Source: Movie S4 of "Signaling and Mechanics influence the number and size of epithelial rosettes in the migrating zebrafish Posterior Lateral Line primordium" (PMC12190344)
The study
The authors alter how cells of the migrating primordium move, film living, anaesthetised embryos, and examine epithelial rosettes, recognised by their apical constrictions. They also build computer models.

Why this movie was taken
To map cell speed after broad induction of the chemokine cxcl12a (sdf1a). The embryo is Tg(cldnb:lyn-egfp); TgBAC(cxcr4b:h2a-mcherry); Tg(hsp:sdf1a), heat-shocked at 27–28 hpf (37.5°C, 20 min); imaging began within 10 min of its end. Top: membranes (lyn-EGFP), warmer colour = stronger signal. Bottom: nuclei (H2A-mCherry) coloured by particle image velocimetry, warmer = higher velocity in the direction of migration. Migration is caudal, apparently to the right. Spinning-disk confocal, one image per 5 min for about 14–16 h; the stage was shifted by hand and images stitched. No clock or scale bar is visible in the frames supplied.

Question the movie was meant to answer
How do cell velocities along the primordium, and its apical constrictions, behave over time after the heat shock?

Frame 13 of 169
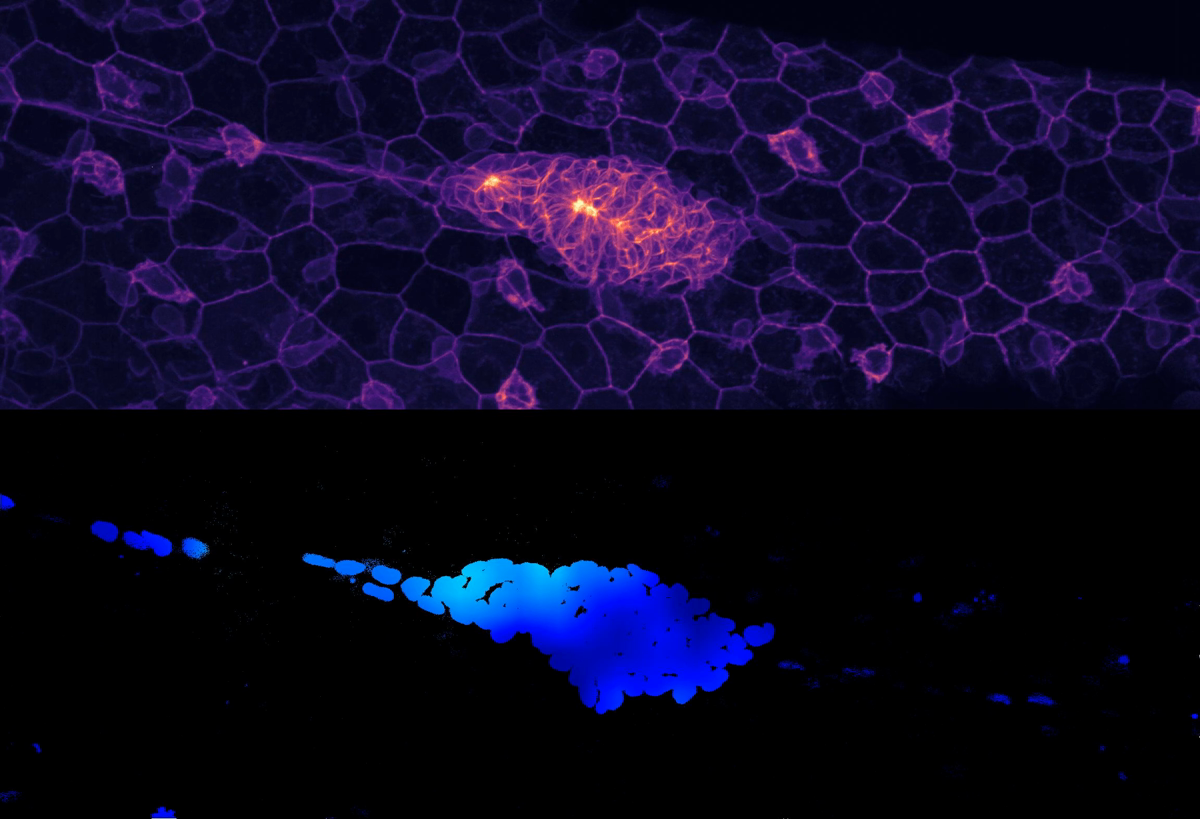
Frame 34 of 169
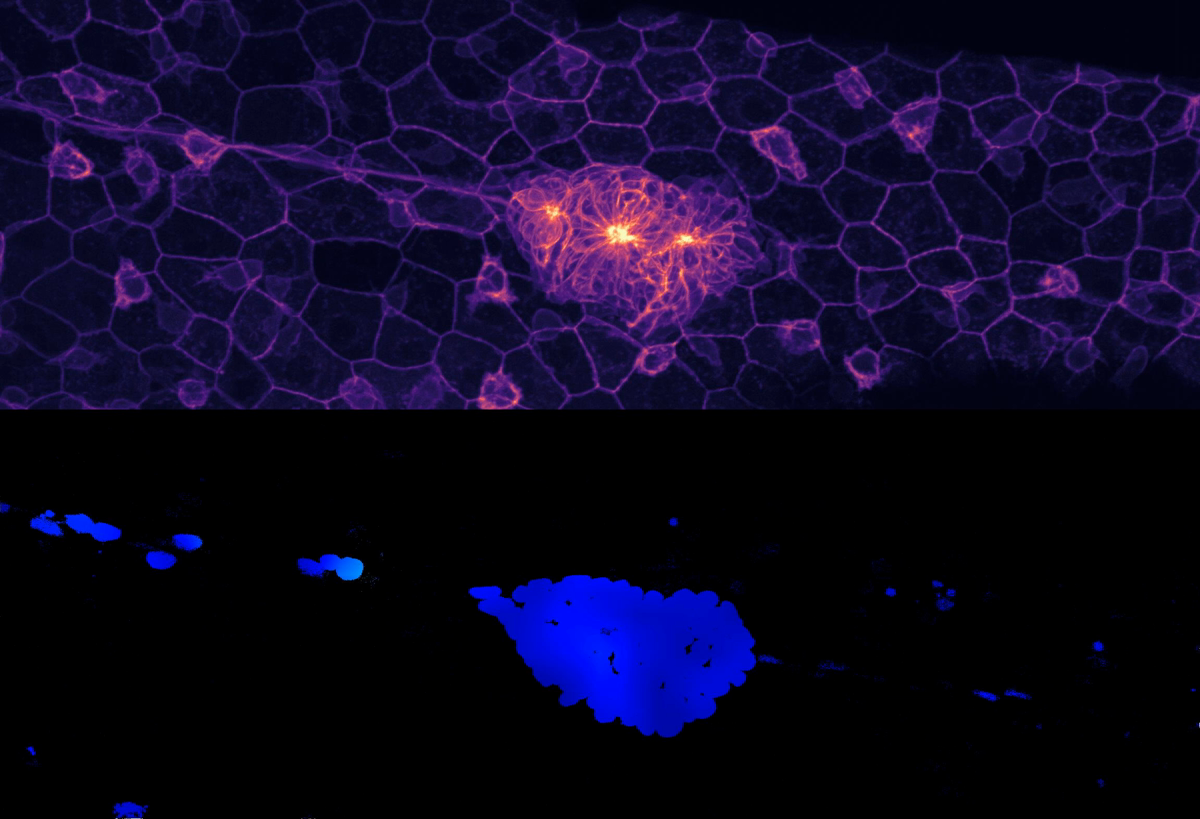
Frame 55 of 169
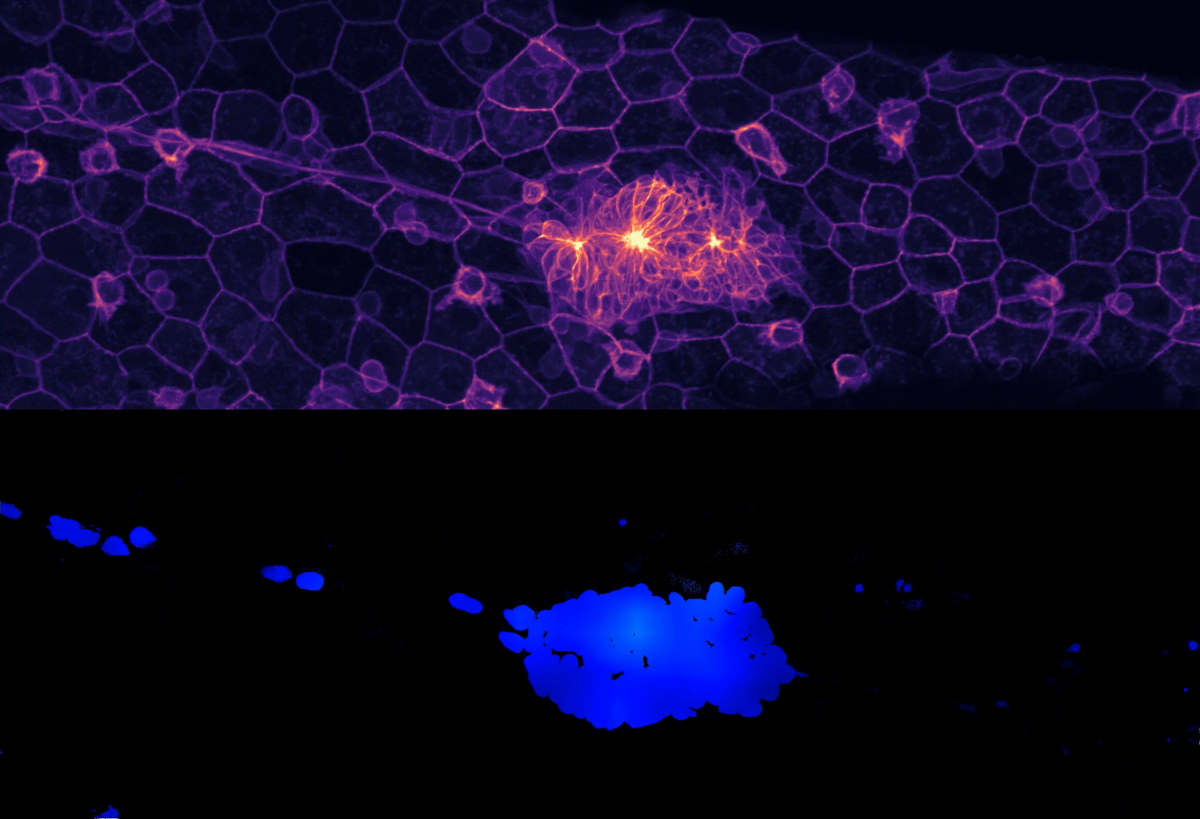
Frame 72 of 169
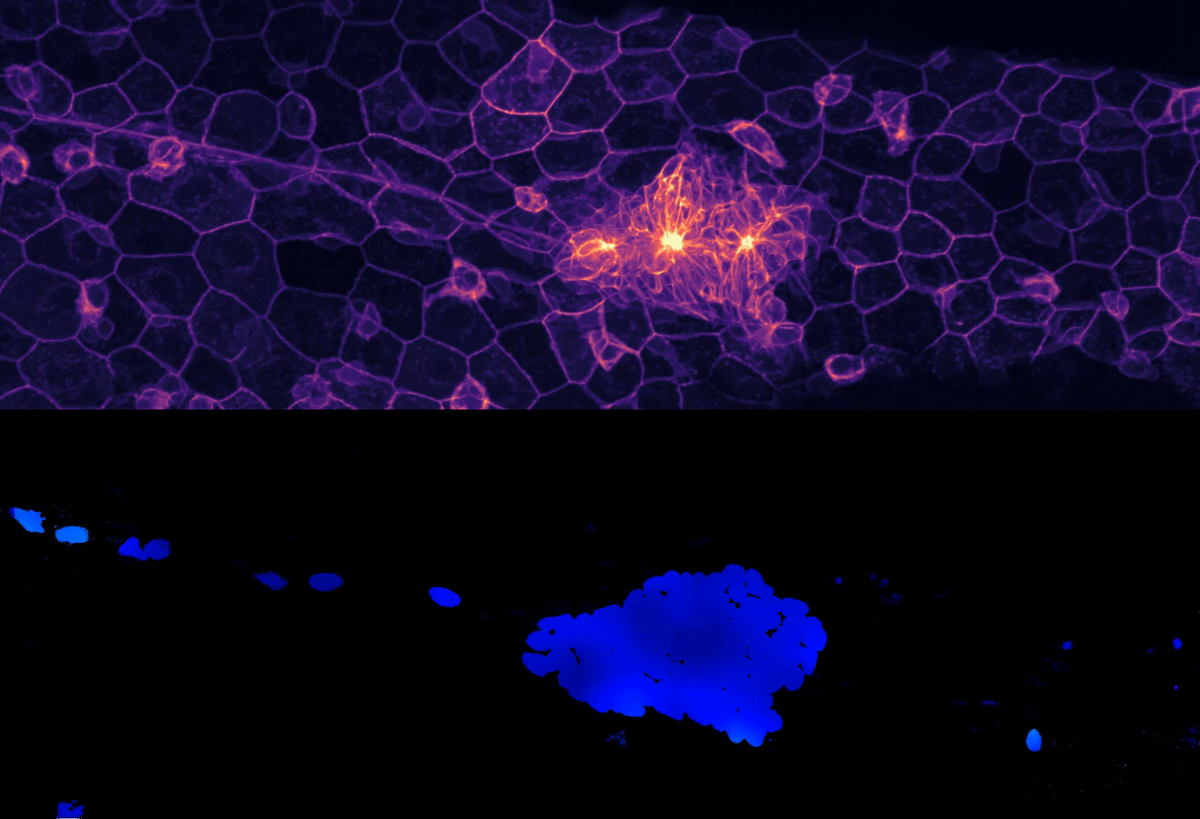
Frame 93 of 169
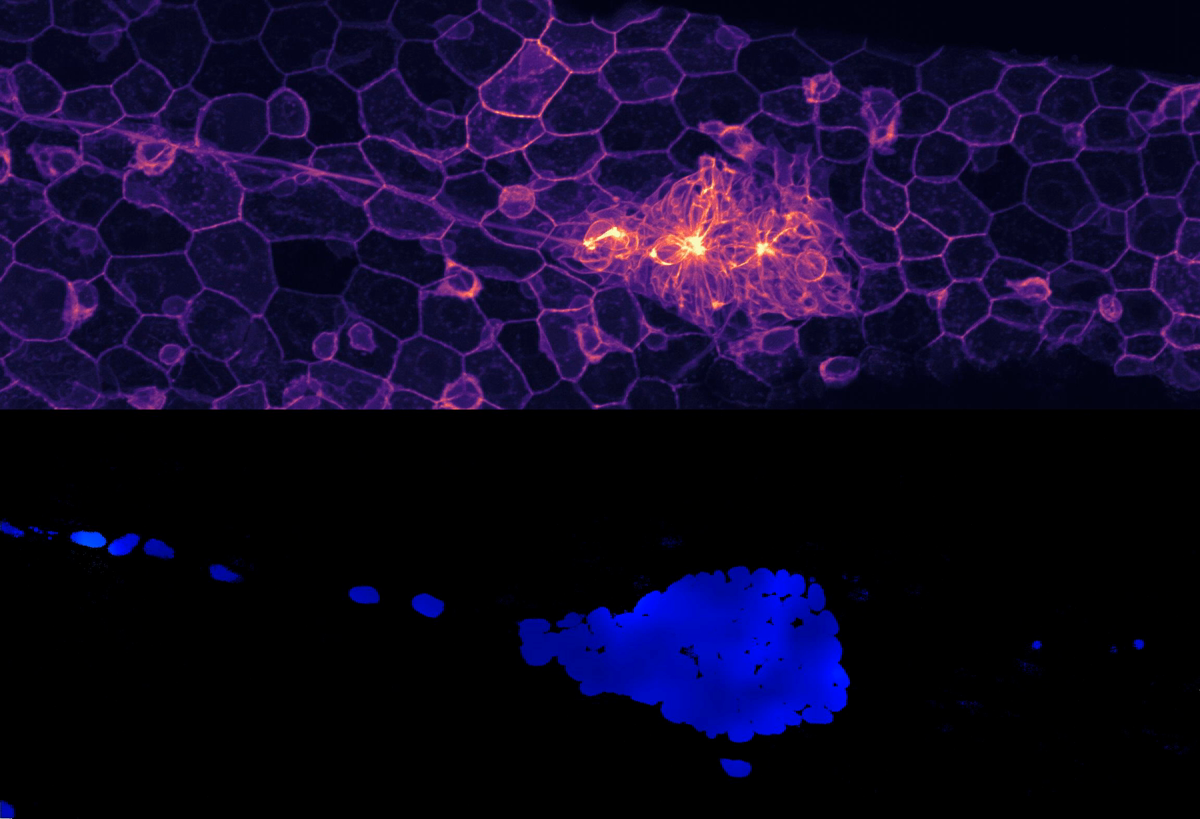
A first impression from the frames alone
The merged rosette stays merged and becomes the larger proneuromast, with rounded cells on both sides of its focus. The central focus absorbs two neighbours early on, is later drawn out along the axis, but is deposited as one organ whose nuclear cluster looks larger than the trailing one. At frames 164-169 bright rounded outlines flank the focus on both sides. Fusion therefore seems irreversible under the tension of renewed migration. One inference is that a fused neuromast inherits more than one set of hair-cell precursors, which would test whether lateral inhibition resets after rosettes merge. Size could instead reflect proliferation or the cells retained when the front departed.

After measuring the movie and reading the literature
Fused rosette becomes one larger sense organ
In the one zebrafish embryo available whose migrating lateral-line tissue was stalled, small cell rosettes merged and were later laid down as a single sense organ with about 1.6 times as many countable cells as its neighbour; whether the merger itself caused the larger size was not tested.

The tests that would settle the cause (lineage label, atoh1a reporter, 3D counts, more embryos) cannot be run on these files; everything below concerns one merged organ in one embryo.

Broad cxcl12a induction stalls the front of the lateral-line primordium while the rear keeps arriving. The first reader noticed that the rosette made by this compression is not pulled apart again and ends as the larger of two deposited organs, with rounded cells on both sides of its focus.

The pixels support this, with a correction. Movie S2 is the same embryo with raw nuclei and a clock. Three foci at frame 10 become one by about frame 20, and a kymograph follows that focus unbranched to frame 169. From about frame 100-110 it is a close doublet or ring about 7 µm across, far less than the original spacing. Projected counts give about 40 nuclei in the central organ and 24 in the trailing one. Intact masks of deposited organs in two other embryos gave 21-30, though several control masks broke up and none is matched for position.

The inference of several inherited precursor sets is weaker. The two brightest cells lie side by side on one side of the focus until about frame 108 and separate only when the rosette is stretched. The unmerged trailing organ also has a pair. A cell touching the focus divides at frames 64-68, and bright outlines appear there soon after. That fits one progenitor dividing once, but the nuclei overlap in projection, other mitoses occur nearby, and no matching division was found for the trailing pair. Late, dimmer bright-edged loops in the central organ also prevent an exact count.

Size has a competing source: the primordium gained about 40 countable nuclei between frames 11 and 131. Merger and proliferation cannot be separated here.

Fusion is not irreversible as a rule. The source plots fused constrictions splitting again in a cxcl12a morphant and states that this sometimes happens when leading cells resume. It also argues that maturing rosettes resist tension, which would predict persistence after a long stall.

The merger of this embryo is shown in Fig 1A, and multiple atoh1a cells per constriction are scored in Fig 2B. The published version, the nearest paper opened, reports fusion in 10/10 heat-shocked primordia. The later fate of the merged rosette is not described in what I read. What is left as new is modest: one example followed to deposition as a larger organ.

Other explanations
1. Proliferation and retained cells explain the size. For: the projected count of the whole primordium rises from 99 (frame 11) to 139 (frame 131); mitoses occur around the focus. Against: the trailing organ in the same tissue stayed small. About 40% as main cause.
2. Normal variation between neuromasts. For: one merged organ, and only a few comparison organs, none matched for position. Against: intact masks there gave 21-30 nuclei. About 15%.
3. The flanking cells are precursors from two merged rosettes (first reader's inference). For: 4 h after heat shock some embryos show more than one atoh1a cell per constriction (Fig 2A,d and 2B); extra bright loops late in the movie. Against: the pair starts adjacent on one side, and the unmerged organ also has a pair. About 30%.
4. Fusion is irreversible in general. Against: the one tracked morphant in Fig S1B re-splits (text). Rejected as a rule.
5. Display saturation faking a single focus. Against: doublets about 7 µm apart are resolved. Below 5%.

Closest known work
Nearest, opened: PMC13405218 (published Development version). Same: fusion into one larger rosette in 10/10 heat-shocked primordia. It also reports splitting under other manipulations, occasional fusion or splitting in controls, and splitting or fusion in mature trailing rosettes in only 3/44. Differs: the passages read do not follow the merged rosette to a deposited organ.
PMC12190344 (opened): the source preprint.
PMC10820872 (passages opened): rosette-integrity mutant with more atoh1a foci, neuromast cells counted; not a merger.
PMC5235355 (abstract only, not opened): Notch activation enlarges lateral-line organs independently of proliferation; different cause.
Left as new: one example of a merged rosette followed to deposition as a larger organ.

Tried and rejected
Counting on the PIV panel was not used, because it has solid fills; raw nuclei in Movie S2 were used.
No exactly matched control neuromast exists: S1 ends at 3 h 25 min, S5 and S6 are morpholino-injected embryos.
In S5 several masks broke up or vanished: frame 170 gave 17 and 13 at the default and high thresholds against 29 at the low one, and frame 90 gave none at the high threshold; S5 frames 130-216 may repeat the same organ, so these are not independent samples.
Before deposition separated the organs (S2 frames 141, 147, 150) central and trailing counted as one mask of 68-75; frame 144 gave 47 versus 24.
The trailing organ's founding mitosis was not found in frames 50-97.
Other mitoses near the central focus (frames 45-50, 103-109) were not followed to their daughters.

